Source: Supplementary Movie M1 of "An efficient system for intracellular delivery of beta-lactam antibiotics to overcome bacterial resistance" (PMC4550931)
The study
The authors join penicillin G to short terpene chains (geranyl or farnesyl), with or without an environmentally-sensitive bond (SB), form the conjugates into nanoparticles, and test them on bacteria and on mouse macrophages.

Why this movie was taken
It is part of the cell-internalisation tests. Living, uninfected RAW 264.7 mouse macrophages were given GePenG-SB nanoparticles (geranyl chain, sensitive bond; about 250-280 nm across) at 25 µg/mL in medium with 0.5% serum, at 37 °C. Green is BODIPY FL C12 cholesteryl ester, a dye co-precipitated into the particles at 0.5%; it reports the dye, not penicillin itself. Grey is the transmitted-light view of the cells. Single panel, confocal microscope, 63x objective, scale bar 20 µm. An opening title card reads "GePenG-SB NPs on living RAW 264.7 cells after 2h". No clock is visible in the frames supplied; the frame interval is not stated, and it is unclear whether 2 h marks the start of filming.

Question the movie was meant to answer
Where is the green nanoparticle signal relative to the cells around 2 h of incubation, and what form does it take?

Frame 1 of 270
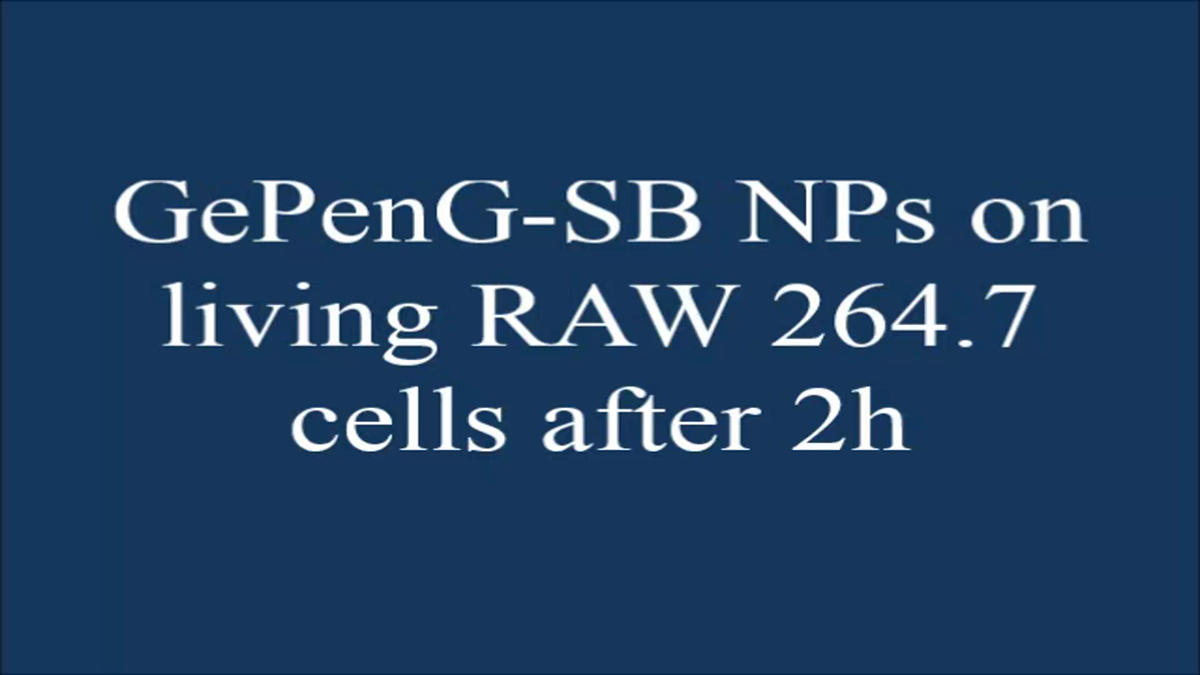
RAW 264.7 cells are mouse macrophages, professional eaters that constantly sample their surroundings. In macrophages generally, particles of 250-280 nm can enter by clathrin-dependent endocytosis, macropinocytosis or phagocytosis, and the resulting vesicles ride along microtubules toward the cell centre while they acidify, fuse and mature into late endosomes and lysosomes. Free penicillin G enters mammalian cells poorly, so bacteria sheltering inside macrophages largely escape it. Coupling the drug to a geranyl chain makes a lipid-like prodrug that assembles into nanoparticles the cell might engulf, and the sensitive bond is presumably there to release penicillin once conditions inside the cell cut it.

The experiment asks where the particles' BODIPY cholesteryl ester sits after about 2 h. Dots inside the cell outline would suggest particles or dye held in endocytic vesicles; a rim would suggest surface binding; a diffuse or membrane-wide signal would suggest dye leaving the particles. Because the dye is a cholesteryl ester, it could also move into lipid droplets or be hydrolysed in lysosomes, so it cannot by itself locate penicillin.

This opening frame is only the title card, naming living cells "after 2h". No macrophage or dye signal is visible yet, so neither uptake nor cell condition can be judged.

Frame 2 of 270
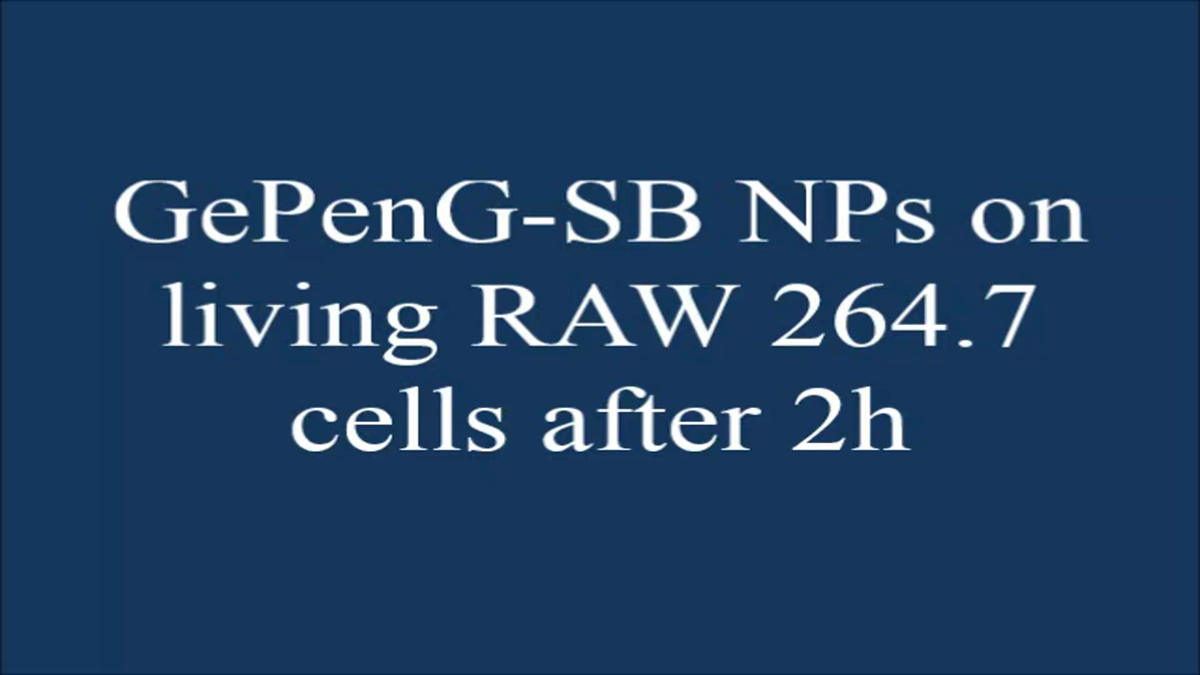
The macrophages are still out of view: the title card simply continues, so this interval says nothing about whether the cells have bound, engulfed or processed the GePenG-SB particles, and no biological time can be read from it. The possibilities set out earlier, dye in endocytic vesicles, at the cell surface, or redistributed into membranes and lipid droplets, all remain open until the first image of the cells appears.

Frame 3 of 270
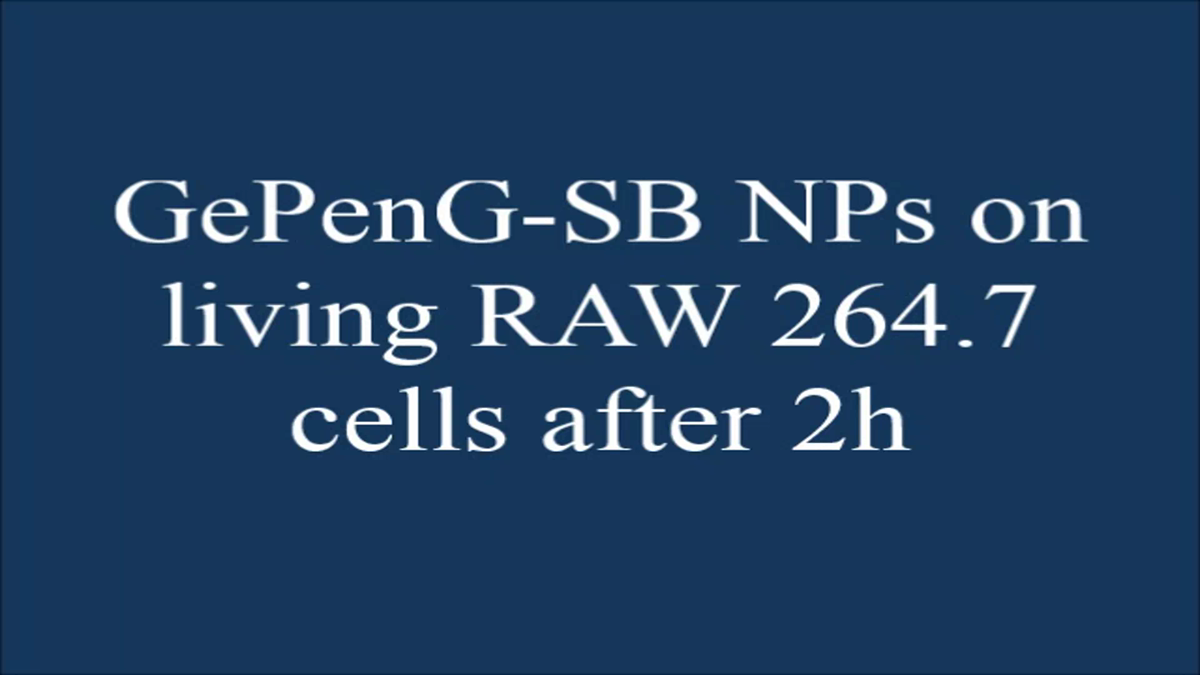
The macrophages have still not come into view; the title card is unchanged, so this interval adds no evidence about whether the cells have bound, engulfed or processed the GePenG-SB particles. The card's "after 2h" refers to the incubation, and no time on the cells' side can be read from the card itself. When the cells do appear, a single view of BODIPY dots overlapping a macrophage would not settle uptake, since particles stuck to the upper or lower surface can look internal in projection. Dots that move within the cell body and keep clear of the nucleus would argue more strongly for vesicles inside the cytoplasm.

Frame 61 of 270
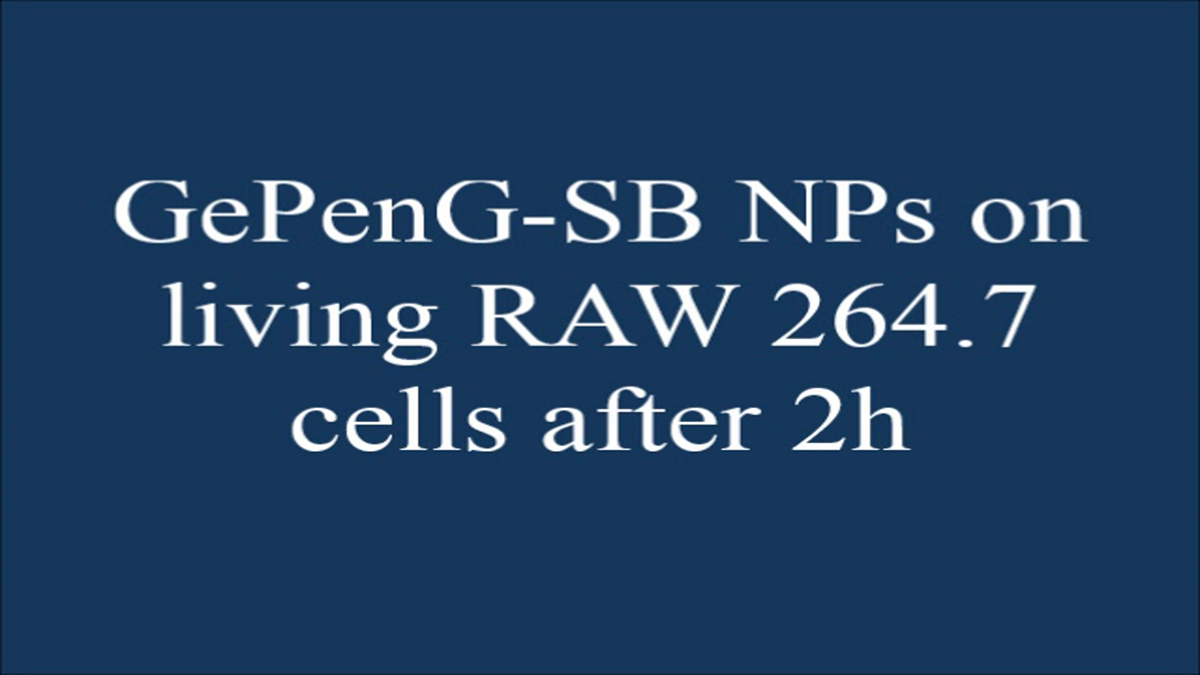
The macrophages remain unseen: the title card runs unchanged through this whole stretch, so nearly a quarter of the movie's frames have passed without any evidence on whether the cells bind, engulf or process the GePenG-SB particles. These frames are editing rather than recording, so they should not be counted as incubation time or as a period in which the cells stayed inactive.

The useful consequence is for what follows: when the cells appear, the BODIPY dye will already have had about 2 h to move, if the card's label holds. In macrophages generally, that is long enough for engulfed cargo to reach late endosomes and lysosomes, so the first view will probably show an accumulated result, and the initial contact and entry steps may have to be inferred.

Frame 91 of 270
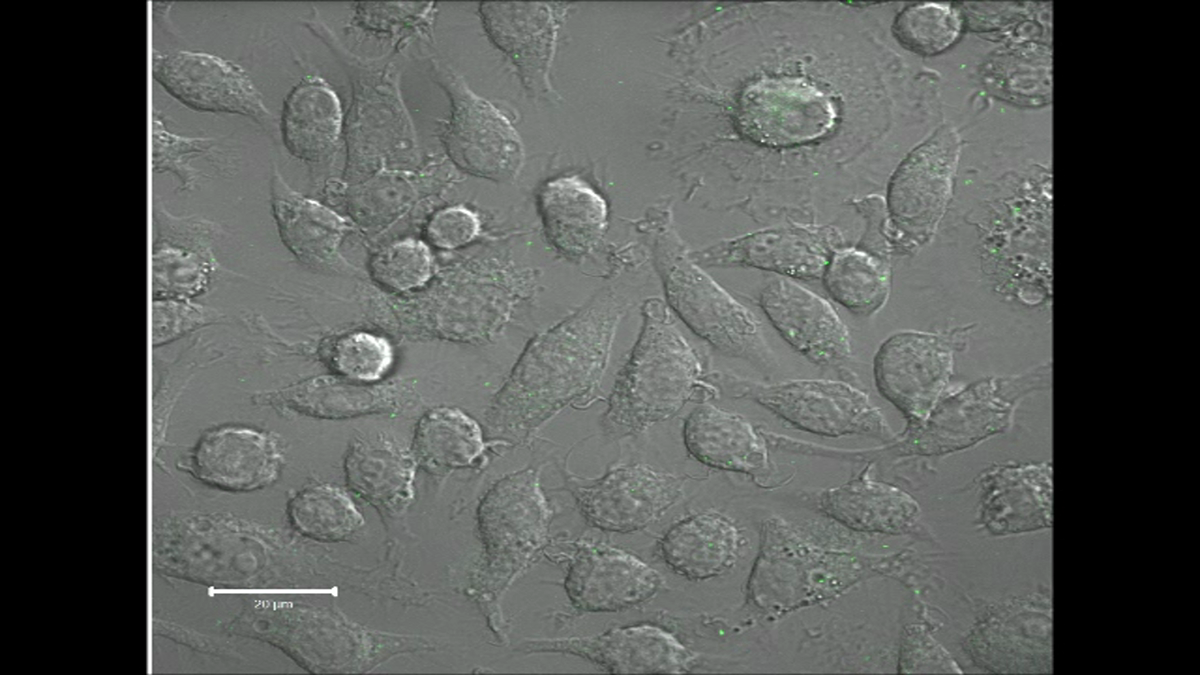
The macrophages come into view carrying the BODIPY dye mainly as small, separate dots, with no continuous rim around the cells. That pattern fits particles or dye held in endocytic vesicles better than dye spread through the plasma membrane. Most cells hold only a few faint dots, often in the cytoplasm beside the nucleus. Brighter ones lie among the vacuoles of the granular and angular cells and near one tip of a spindle-shaped cell, where endosomes would probably collect them, although lipid droplets could also take up this dye. Other dots sit at cell edges or on open substrate, so some particles remain outside, and part of the overlap may be surface binding.

One cell differs, with a thin skirt spread roughly 35-40 µm across and a thick, domed centre that carries a patchy haze. The haze fills one side of the dome and leaves a smooth oval area, probably the nucleus, almost free of signal, so the dye is probably in perinuclear cytoplasm, as crowded out-of-focus vesicles or as dye released into membranes; autofluorescence remains possible. The population mixes well-spread cells with rounded ones, which may be loosely attached, dividing or stressed; the picture is stretched sideways by about a third, which exaggerates some oval outlines. Uptake is plausible, but only dot movement could strengthen it.

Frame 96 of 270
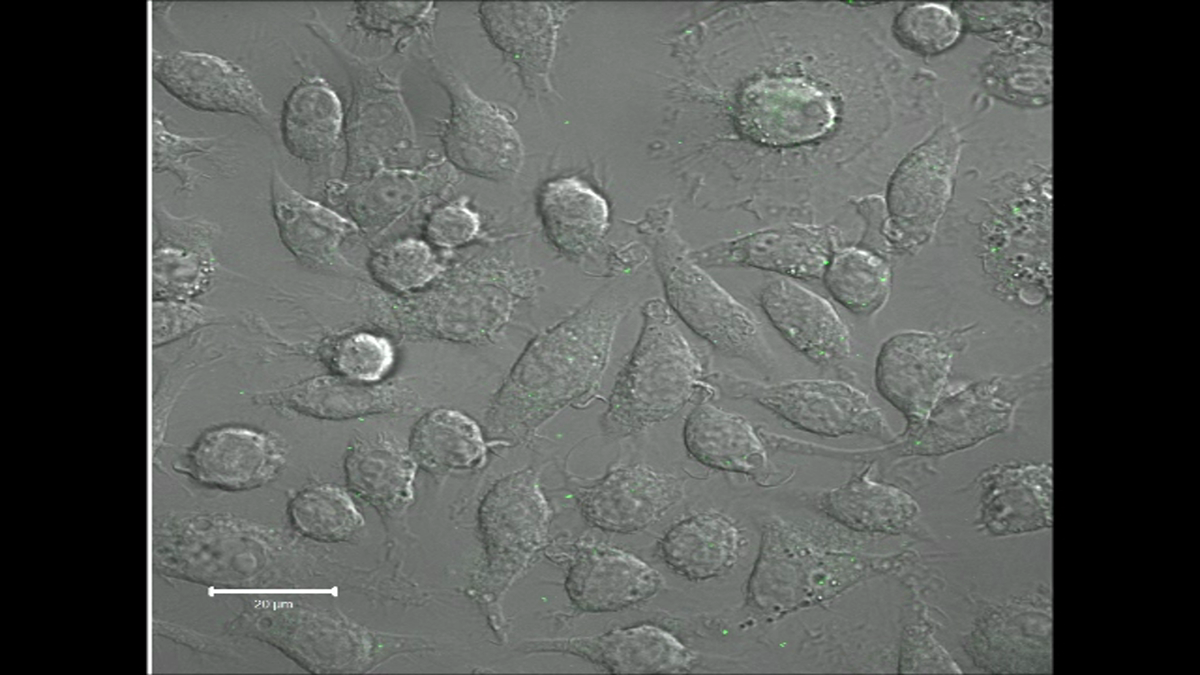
The macrophages hold on to their BODIPY-labelled material while particles outside them move freely. Most dots over the open spaces between cells have left their earlier positions and others appear elsewhere, as expected for nanoparticles diffusing or drifting in medium, or passing through the focal plane. So many of the dots I placed on open substrate were probably suspended rather than stuck there. In contrast, the dots among the vacuoles of the two granular cells and over the rounded cell touching the spindle-shaped group stay close to where they were. Such restraint fits endocytic vesicles, but firm surface binding would also hold them. The domed cell's haze is unchanged.

The cells themselves barely shift, although the smaller of two touching round cells pushes out a small surface bump, probably a bleb or ruffle. No dot is seen entering there. The changes arrive as one step between images, so no speed can be given.

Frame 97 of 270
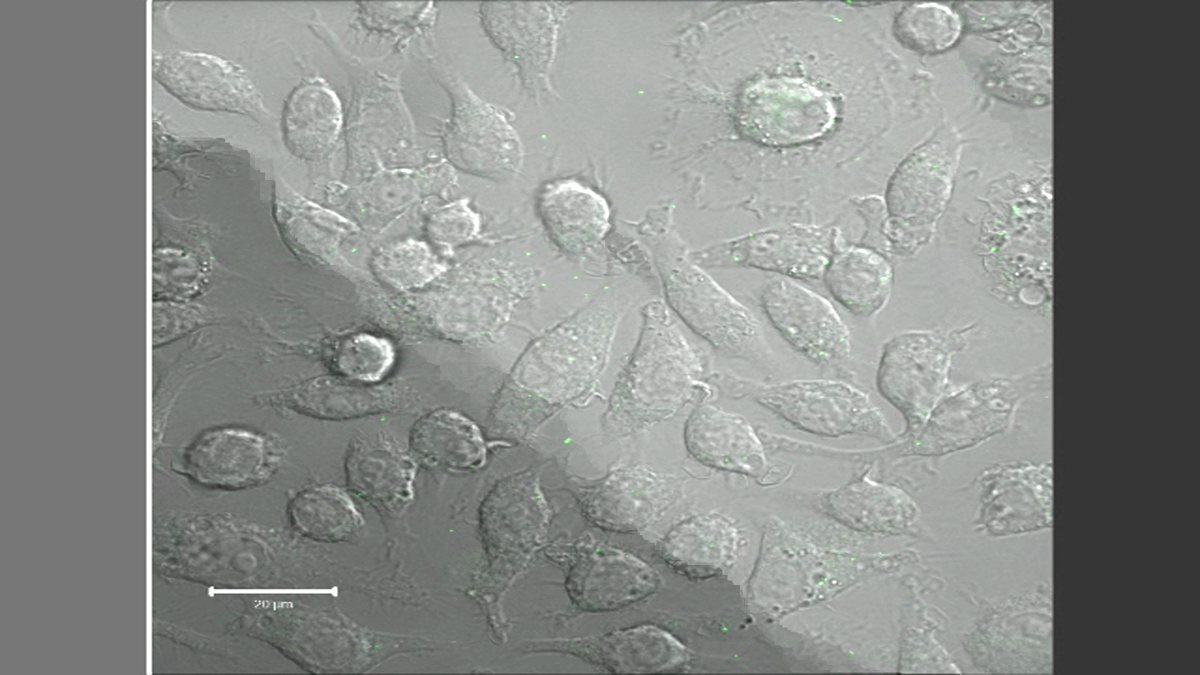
The macrophages keep their shapes and contacts over this step, while the free BODIPY-labelled particles between them go on exchanging positions. About two-thirds of the dots over thick cell bodies in the first image still have a dot within about 1 µm of the same place, against only 2 of 14 over open ground. This supports suspended particles diffusing or crossing the focal plane outside, and restrained dye on or in the cells. The sharp change in background brightness also covers the blank margins, so it is a video artefact and says nothing about the cells; it also makes small changes in dot intensity unreliable.

Signal persists among the vacuoles of the granular cell, and the domed cell keeps its haze. Dots also remain clustered near the dark vacuoles of the angular cell, as expected if endocytic compartments hold them, although lipid droplets or surface attachment could do the same. The dots over the rounded cell beside the spindle-shaped group look weaker in this disturbed picture but keep their positions, so they are still held. One dot just outside the angular cell's edge stays put too, showing that being held still does not prove internalisation. No entry event is visible.

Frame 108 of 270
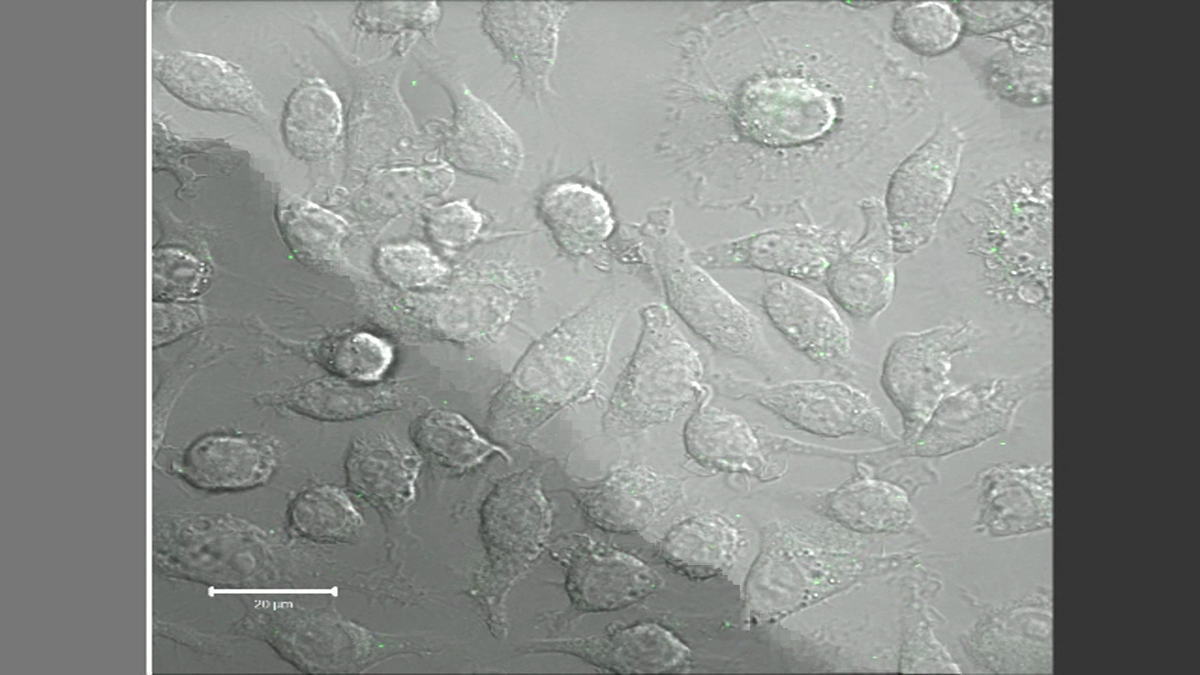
The macrophages are visibly remodelling while their cell-associated BODIPY dots largely stay with them, which shows that the dye sits on or in living, active cells. The lower of the two touching round cells shortens and becomes flat-topped while its surface stays granular, and a nearby rounded cell draws out into a teardrop ending in a hooked process. A faint dot at the teardrop cell's lower margin moves with that margin, as expected for dye attached to or just inside the membrane. A spread cell near the granular one reshapes its upper edge, probably by ruffling. Actin and myosin probably drive these changes; in macrophages generally, ruffling can feed macropinocytosis, but no dot is seen entering here.

Dots remain among the vacuoles of the granular and angular cells even as their exact pattern shifts, as expected for vesicles moving within a confined region, though lipid droplets remain possible. In contrast, the bright particle in the open space between cells disappears. A new dot at the margin of a spread cell may be early contact or only passing overlap. The domed cell's haze persists.

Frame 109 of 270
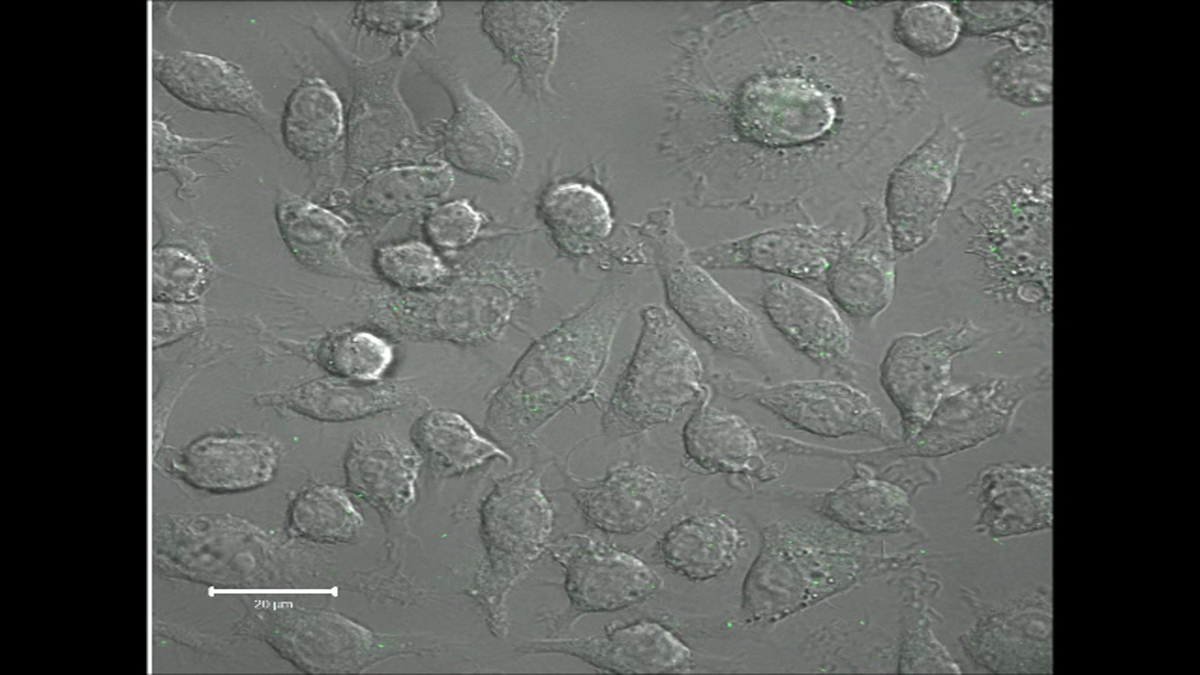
The macrophages keep remodelling their edges by small amounts while hardly moving. The teardrop cell keeps its hooked process while its body tapers towards the hook's base, as expected when a cell pulls on or fills an adhesive process. The upper margin of the cell near the granular one changes shape again, probably through actin-driven ruffling and retraction. The lower of the two touching round cells keeps its flat-topped, granular form.

The BODIPY dots still behave as two groups. A particle appears in the open space beside the oval cell, while the one over the gap near the upper cells has gone, as expected for free particles drifting or crossing the focal plane. In contrast, dots stay in the narrow gaps between the rounded cell and its neighbours, probably caught on surfaces or fine processes, so holding still again does not prove uptake. A dot newly seen at the rounded cell's edge could be contact or overlap. Signal remains among the vacuoles of the granular and angular cells, and the domed cell keeps its haze. No engulfment is visible.

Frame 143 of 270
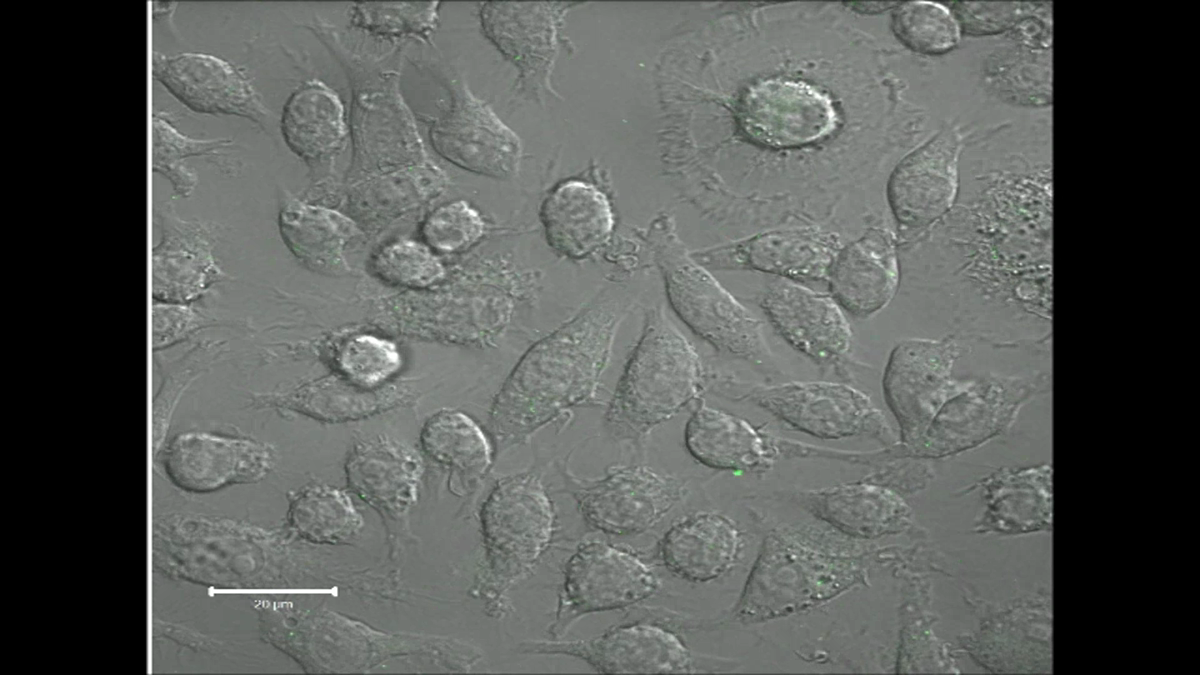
The macrophages keep reshaping without travelling far, and the largest change is in the granular cell, which spreads. It pushes a broad fringe of ruffles and fine fingers outward, and the area of it in view grows by roughly half from the first cell image, probably through actin-driven protrusion with new adhesion. The BODIPY dots among its vacuoles stay with the cell body rather than moving out into the fringe, as expected for cell-held dye. The oval cell gradually pushes out a rough lobe at one end, then its body shortens and narrows behind it, giving a pear shape, as at the start of migration. The former teardrop cell pulls in its pointed end and rounds, leaving fine strands that look like retraction fibres. The lower round cell pulls its top up into a peak and then lowers it, still granular throughout.

A dot at the edge of a dark vacuole in the angular cell, and one near the tip of a spindle-shaped cell, hold their places across the whole interval, strengthening the case for cell-held dye, though lipid droplets remain possible. A dot briefly over the rounding cell disappears, more like passing overlap or focus change than uptake. A brighter particle, perhaps a cluster, now touches the edge of another cell; this could be contact, but no engulfment is visible. The domed cell's haze remains.

